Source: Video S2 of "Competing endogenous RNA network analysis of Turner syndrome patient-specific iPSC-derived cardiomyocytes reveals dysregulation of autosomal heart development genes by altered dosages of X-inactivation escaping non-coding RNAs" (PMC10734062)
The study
The authors reprogram blood cells from healthy female donors (46,XX) and from Turner syndrome patients (45,X, a single X chromosome) into induced pluripotent stem cells (iPSCs), turn these into cardiomyocytes (CMs) by a stepwise series of medium changes, and compare the two groups in cell behaviour, mitochondrial DNA content and RNA expression.

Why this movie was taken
It shows the living Turner syndrome (45,X) CM culture on day 8; Video S1 is the wild-type counterpart. The authors score spontaneous contraction in what they call CM clusters, at least four per line. The view is a single panel of greyscale transmitted light, with no fluorescent marker or stain described. Nothing in the field is labelled; the blue strip along the top is probably the edge of a software window, not sample. The file has 73 frames. Frame interval, playback speed and scale are not stated, and no clock or scale bar is visible in the frames supplied.

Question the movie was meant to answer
Do the cells in this culture move spontaneously, and if so, where, how strongly and with what rhythm?

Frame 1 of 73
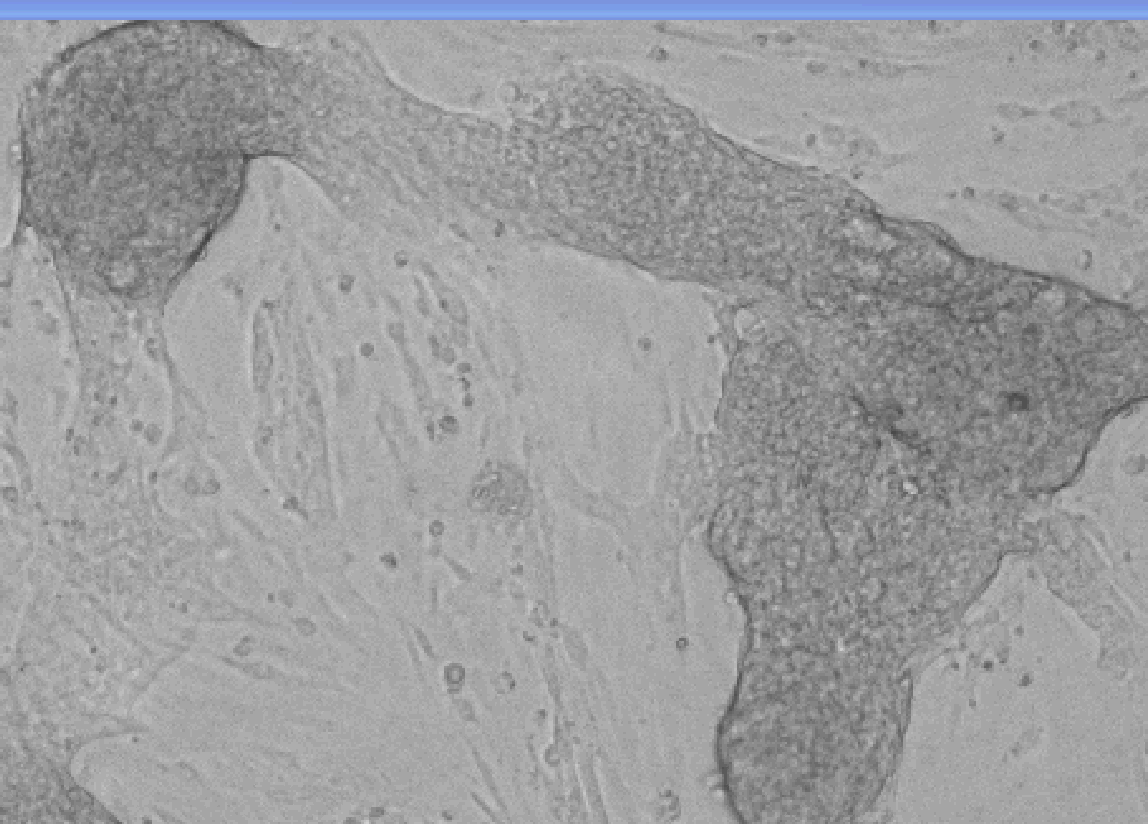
By day 8 these 45,X iPSC-derived cells have organised into thick, multilayered masses, the sort of structure the authors score as CM clusters. A rounded mound joins a long ridge through a thinner neck, and the ridge widens into a broad, folded body with a blunt lobe. Their darkness and grain come from light passing through many stacked cells. Between them, flat, elongated cells spread sparsely over the dish, probably non-myocytes or less advanced progeny, among small round bodies that are probably dead or detached cells. With no marker, cell identity here is inferred from form.

In other iPSC differentiations, beating often begins around days 7 to 10. Immature cardiomyocytes depolarise on their own, calcium entry triggers further release from internal stores, and sarcomeres shorten; gap junctions pass the excitation on, so a connected mass can twitch as one. The continuous tissue here could provide such a path, but contact alone does not prove electrical coupling.

The movie tests whether 45,X cells have reached that functional stage. One frame cannot tell rest from contraction, so this is only a reference position. The sharp cluster margins and the dark crease and spots inside the broad body are landmarks that active shortening should displace and then release, whereas drift would carry the whole field together.

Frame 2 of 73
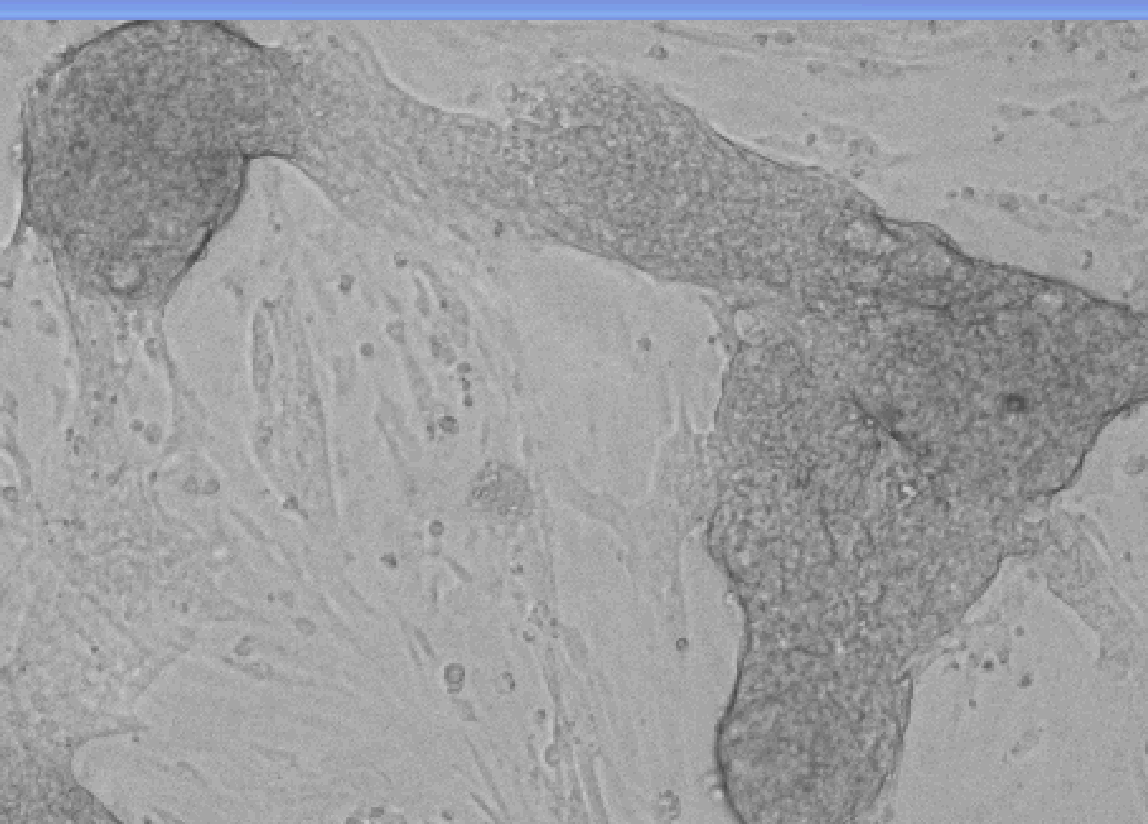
The dense tissue springs back between these two frames, so a twitch was probably already under way when the movie opens on this 45,X culture. The broad body slides away from its upper margin toward the blunt lobe, its stepped, gapped crease closes into a narrow, straight line, and the mound's outer edge returns toward the ridge. The ridge, which is the more compact part at frame 1, spreads by one to two percent in area. The flat cells and loose bodies beside the clusters hold still, which argues against stage or camera drift.

Spreading of the ridge while its neighbours slip away from it fits release: calcium is cleared, cross-bridges detach and the tissue stretched around the shortened part recoils. The crease is probably a fold that opens when the ridge and upper margin pull the body toward them. Mound, ridge and body moving in one interval hints at shared excitation, but mechanical pull alone could do this. With no earlier frame, the shortening itself was not seen, and rhythm cannot yet be judged.

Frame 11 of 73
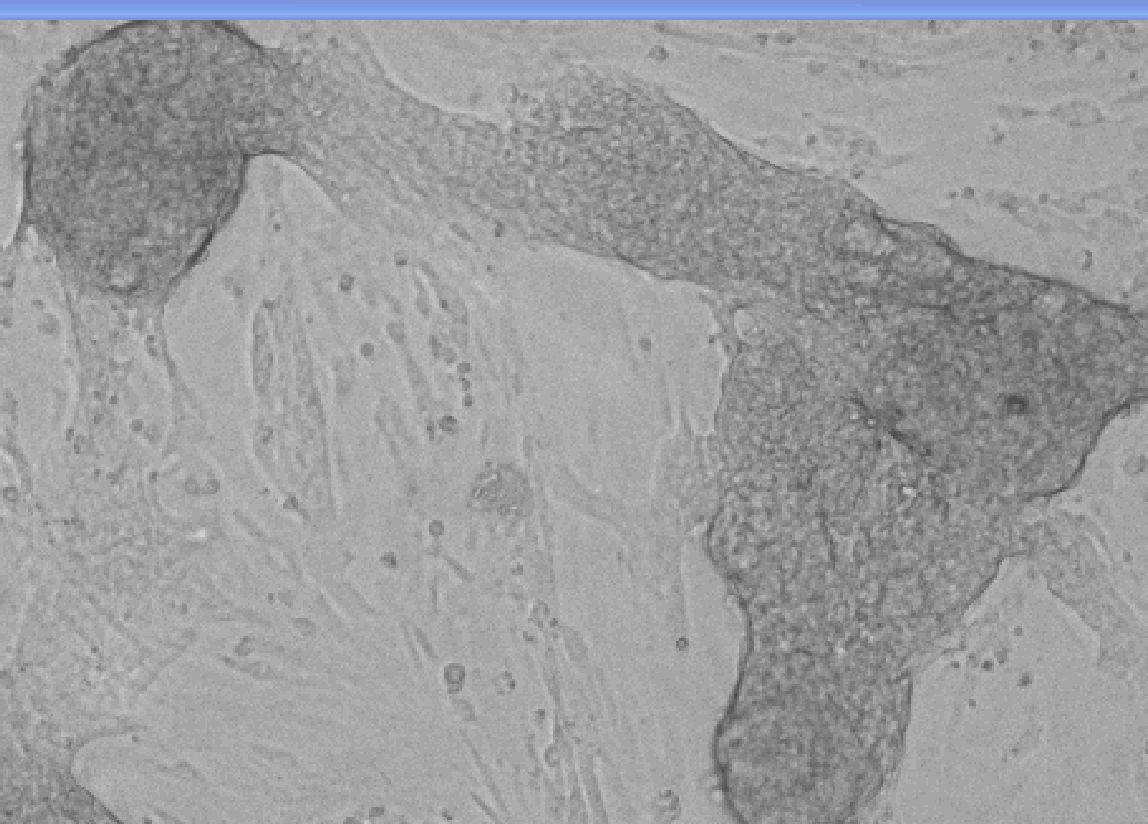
The dense tissue rests through frame 10 and then contracts abruptly, as a spontaneous twitch after a pause would look. By frame 11 the mound has shrunk by about one percent in area: its outer edge and lower end pull in toward its centre, flattening the pale round patch there. The ridge and the blunt lobe shrink by nearly two percent, whereas the broad body between them changes area little. Its lower part and dark spot are drawn toward the lobe, so it is probably being pulled more than it shortens. A separate dense mass, cut off by the edge of the field, moves in the same frame. Loose bodies nearby stay in place, so this is not drift.

Probably a spontaneous depolarisation has triggered calcium release and sarcomere shortening in several regions within one frame. Mound, ridge and lobe starting so close together fits excitation spreading through connected cells, although the sampling is too coarse to show which fired first. Recoil of this beat has yet to be seen.

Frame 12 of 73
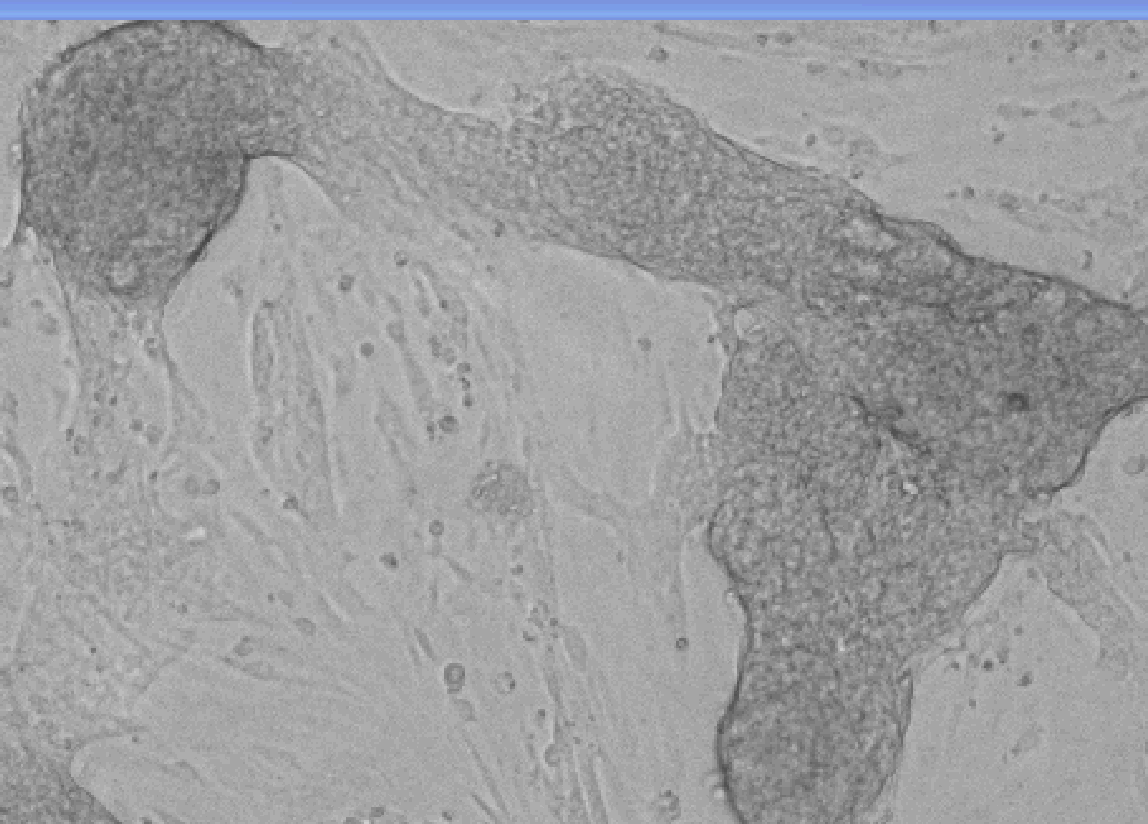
The beat reaches its largest displacement in the broad body while the mound and lobe are already giving back their shortening. The body reverses direction and sweeps toward its upper margin, carrying the dark spot with it, by a distance of one to two percent of the mound's width. Its crease opens into a stepped, gapped fold. The ridge stays about two percent smaller in area than at rest and the neck slides toward it, so the ridge is probably still pulling.

The mound's pale patch is round again, and its outer edge swings from drawn in to bulging slightly outward, leaving the mound a little larger than at rest; the lobe also re-expands. Loose bodies nearby stay put. The ends of the tissue therefore seem to release while its middle still holds tension and stretches the parts around it. That could mean earlier activation or briefer contraction at the ends. In another iPSC-cardiomyocyte sheet, contraction began at several sites although excitation crossed it in one direction (PMC7511828), so this order does not by itself reveal the pacemaker. Rhythm still needs another complete cycle.

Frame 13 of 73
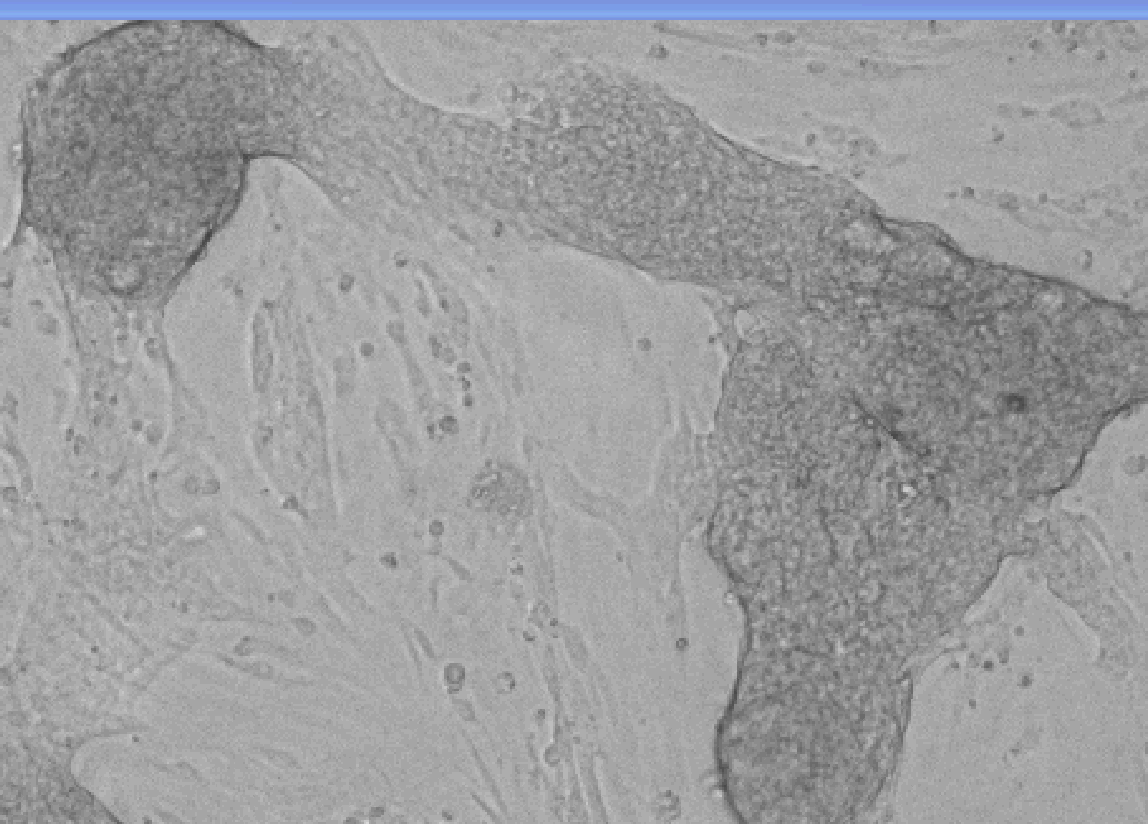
The broad body now relaxes, giving back about three quarters of its displacement in one frame. Its stepped, gapped crease closes into a single straight, narrow line, and the body and dark spot slip back from the upper margin, as expected when calcium is pumped back into stores or out of the cells, cross-bridges detach and stretched tissue springs back. The ridge regains most of its area, and the mound's outer edge settles inward from its bulge. Nearby loose bodies hold still. A small shift remains, so relaxation is fast but not quite finished.

This repeats the change from frames 1 to 2, supporting the view that frame 1 caught an earlier beat. The mound's brief bulge was probably passive stretch by the still-contracting ridge or by tissue attached beyond it, since it subsides with the ridge. The two similar recoils are 11 frames apart, a provisional beat interval with short movement and long rest. Regions settling together fits shared excitation, but mechanical pull remains possible.

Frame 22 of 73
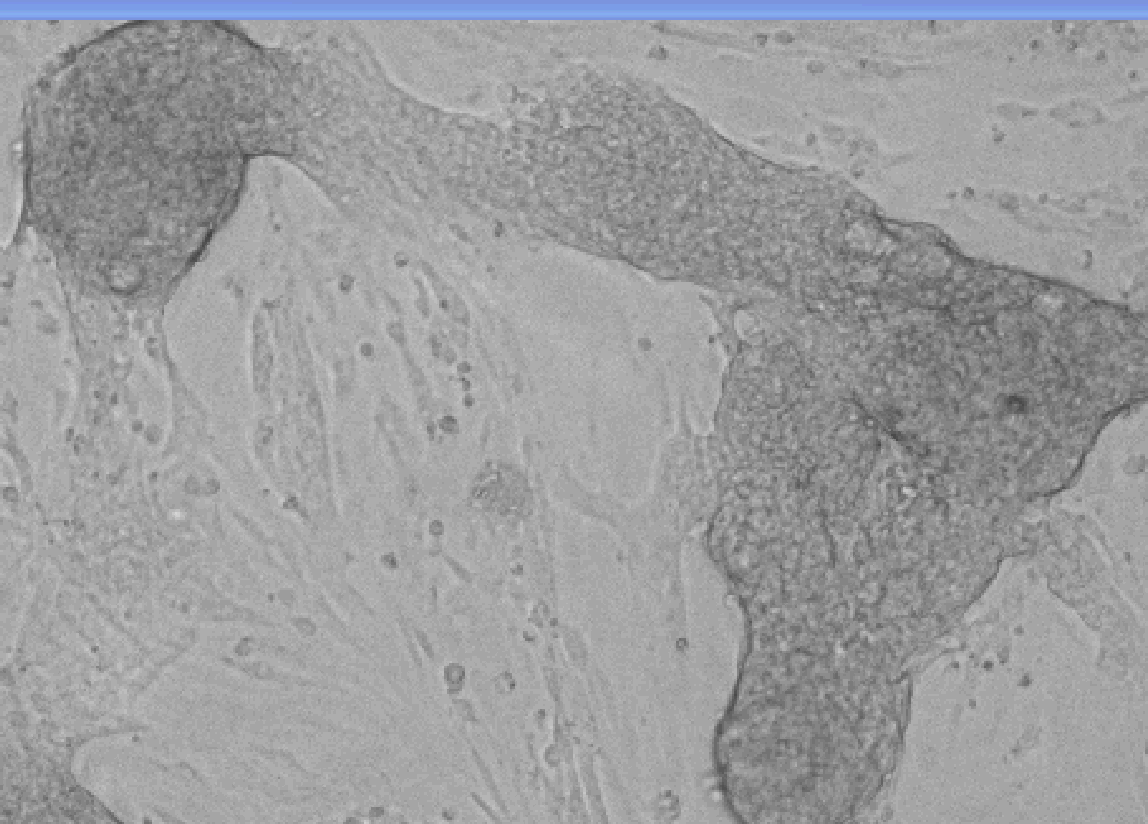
The clusters rest between beats and then begin the next contraction at the very end of this interval. The small shift left at frame 13 disappears within about two frames, and mound, ridge, body and lobe hold still through frame 21. A still phase this long suits a diastole-like state: calcium is probably low, sarcomeres are relaxed, and pacemaking cells are presumably drifting back toward threshold. It also argues against sustained contracture or slow creep.

At frame 22 the tissue starts to shorten. The lobe shrinks by about one percent in area and the mound and ridge by slightly less, the mound's lower end draws up toward its centre, and the lower part of the broad body is pulled toward the lobe. The crease stays closed. The pattern matches frame 11 but is weaker, as if this beat had been caught slightly earlier in its course. This onset comes 11 frames after the last one, in line with the spacing of the two recoils.

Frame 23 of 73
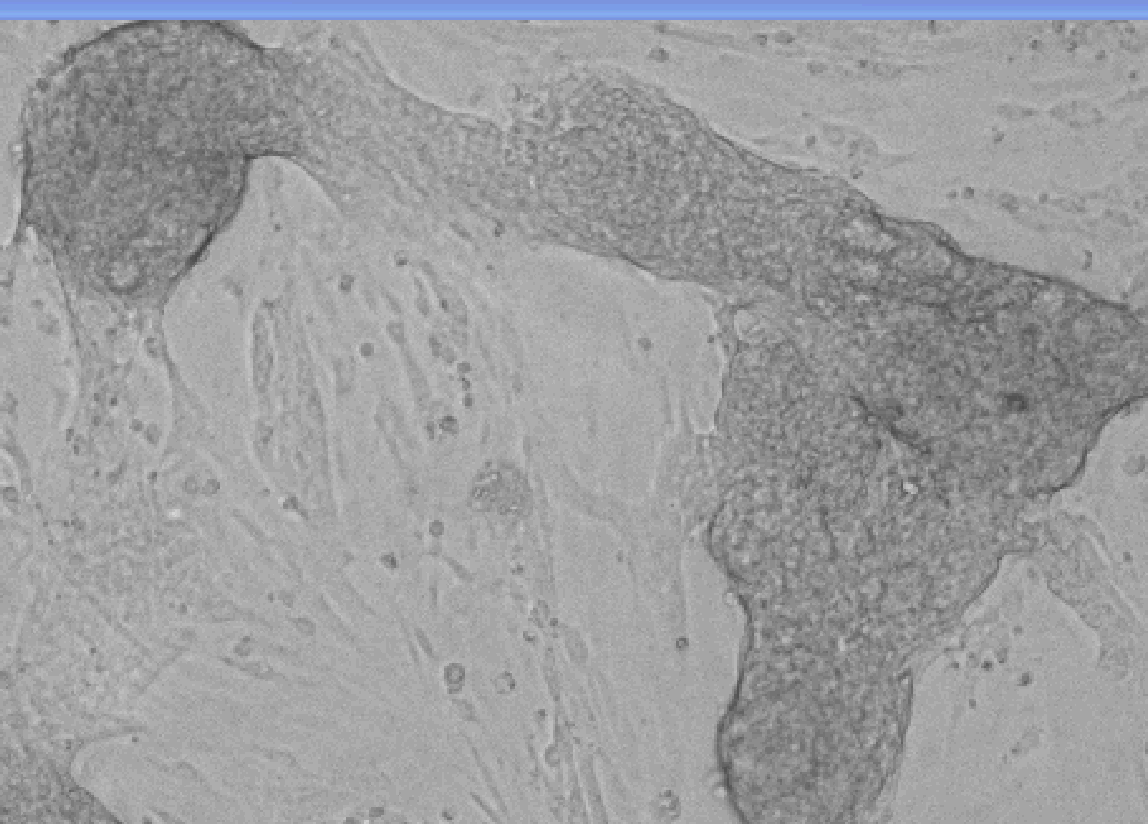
The contraction that began a frame ago reaches its strong phase. The broad body reverses and sweeps toward its upper margin, taking its dark spot with it, and the narrow crease opens into the stepped, gapped fold seen at frame 12. The lobe, which had been pulling inward on itself, is now drawn toward the body, and the neck-facing side of the mound is drawn toward the ridge. The ridge is about two percent smaller in area than at rest, so cardiomyocytes there are probably holding tension and dragging the tissue on both sides. Loose bodies outside the clusters stay put.

The same fold shape has now appeared at frames 1, 12 and 23, which supports a fairly regular beat of about 11 frames. As in the earlier beat, mound and lobe move first and the broad body follows, so the sequence repeats and is not chance jitter. Repeated joint movement makes shared excitation more plausible, though mechanical pull remains possible. This beat's recoil has yet to be seen.

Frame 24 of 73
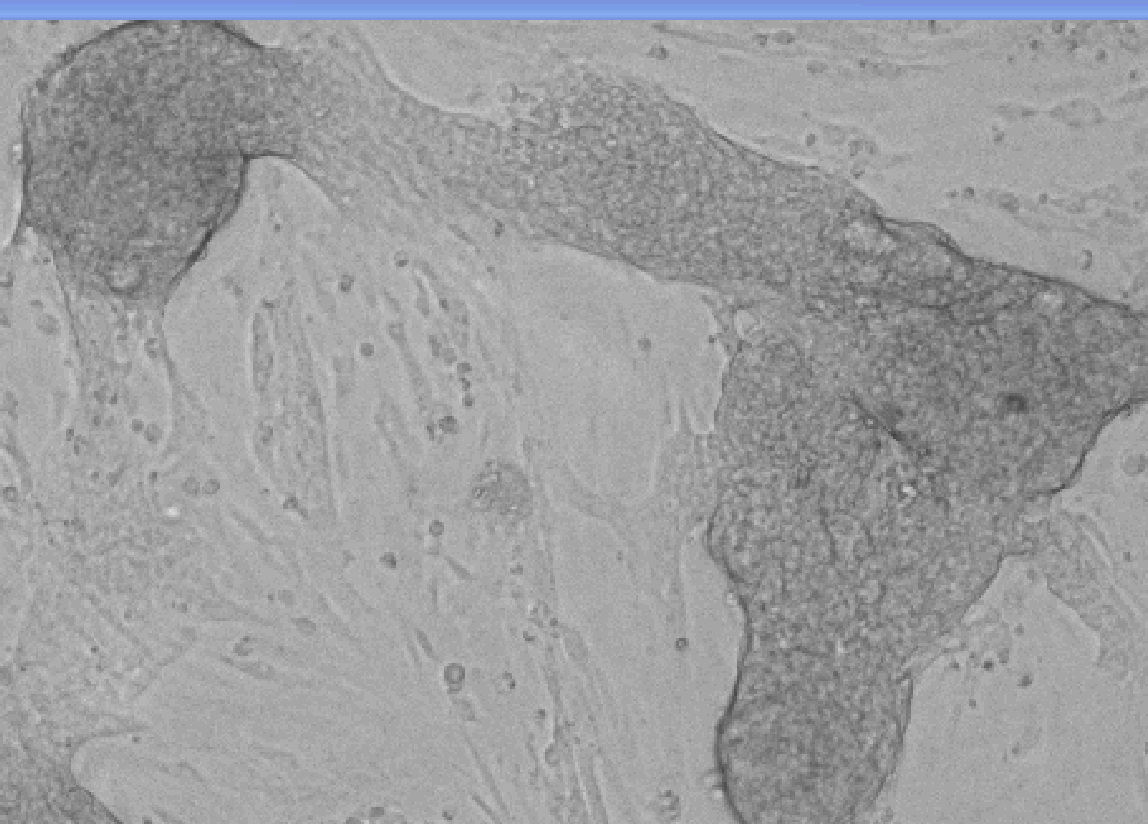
The broad body relaxes, giving back about three quarters of its displacement in this one frame. Its stepped, gapped fold closes again into one straight, narrow crease, the body slips away from its upper margin, the lobe slides back to near its resting place, and the neck-facing side of the mound lets go of the ridge. Loose bodies outside the clusters hold their places. Cardiomyocytes are probably clearing calcium into stores and out through the membrane, so that cross-bridges detach and the stretched tissue springs back.

Matching recoils at frames 2, 13 and 24 now give two equal intervals of 11 frames, so the rhythm looks regular over this stretch. Visible movement fills only about three frames of each cycle, from the first shortening through fold opening to recoil, leaving a long diastole-like rest. Without a frame interval, this cannot become beats per minute. The repeated joint settling of mound, body and lobe fits one shared pacemaking source, but mechanical pull is still not excluded.

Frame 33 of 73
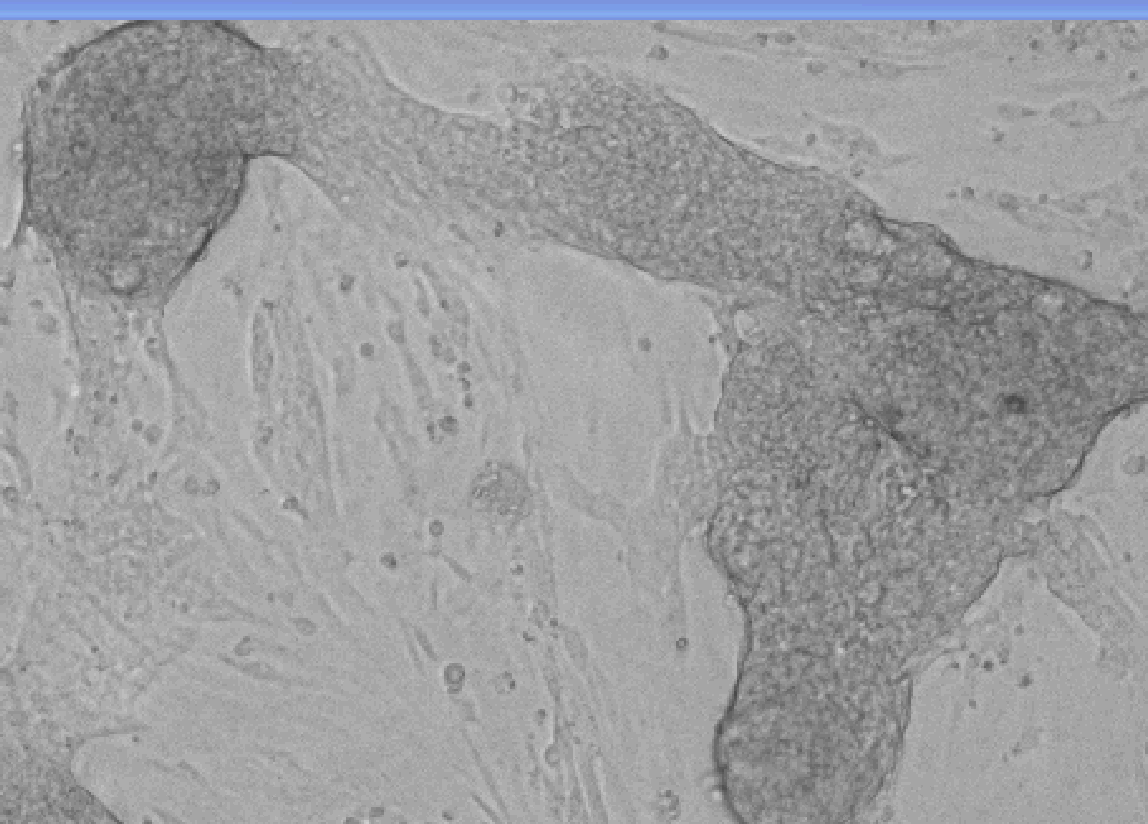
The clusters spend most of this interval in another diastole-like rest and start to contract again in its last frame. A trace of the previous beat fades by about frame 26, and mound, ridge, body and lobe then hold still through frame 32, with no extra or skipped beat. At frame 33 the lobe shrinks by nearly one percent in area and the mound and ridge by about half a percent, while the crease stays closed. This is the weak beginning of a twitch, like frame 22 and again 11 frames later.

A long pause followed by a brief twitch suits cells that rebuild their trigger slowly. In other iPSC-derived cardiomyocytes, low inward-rectifier potassium current makes depolarisation easier, and HCN current and sodium-calcium exchange help carry the membrane toward threshold (PMC11674228). The same probably happens here, but the movie shows only movement, not voltage or calcium. If the sequence holds, the broad body should sweep upward and its fold should open in the next frame.

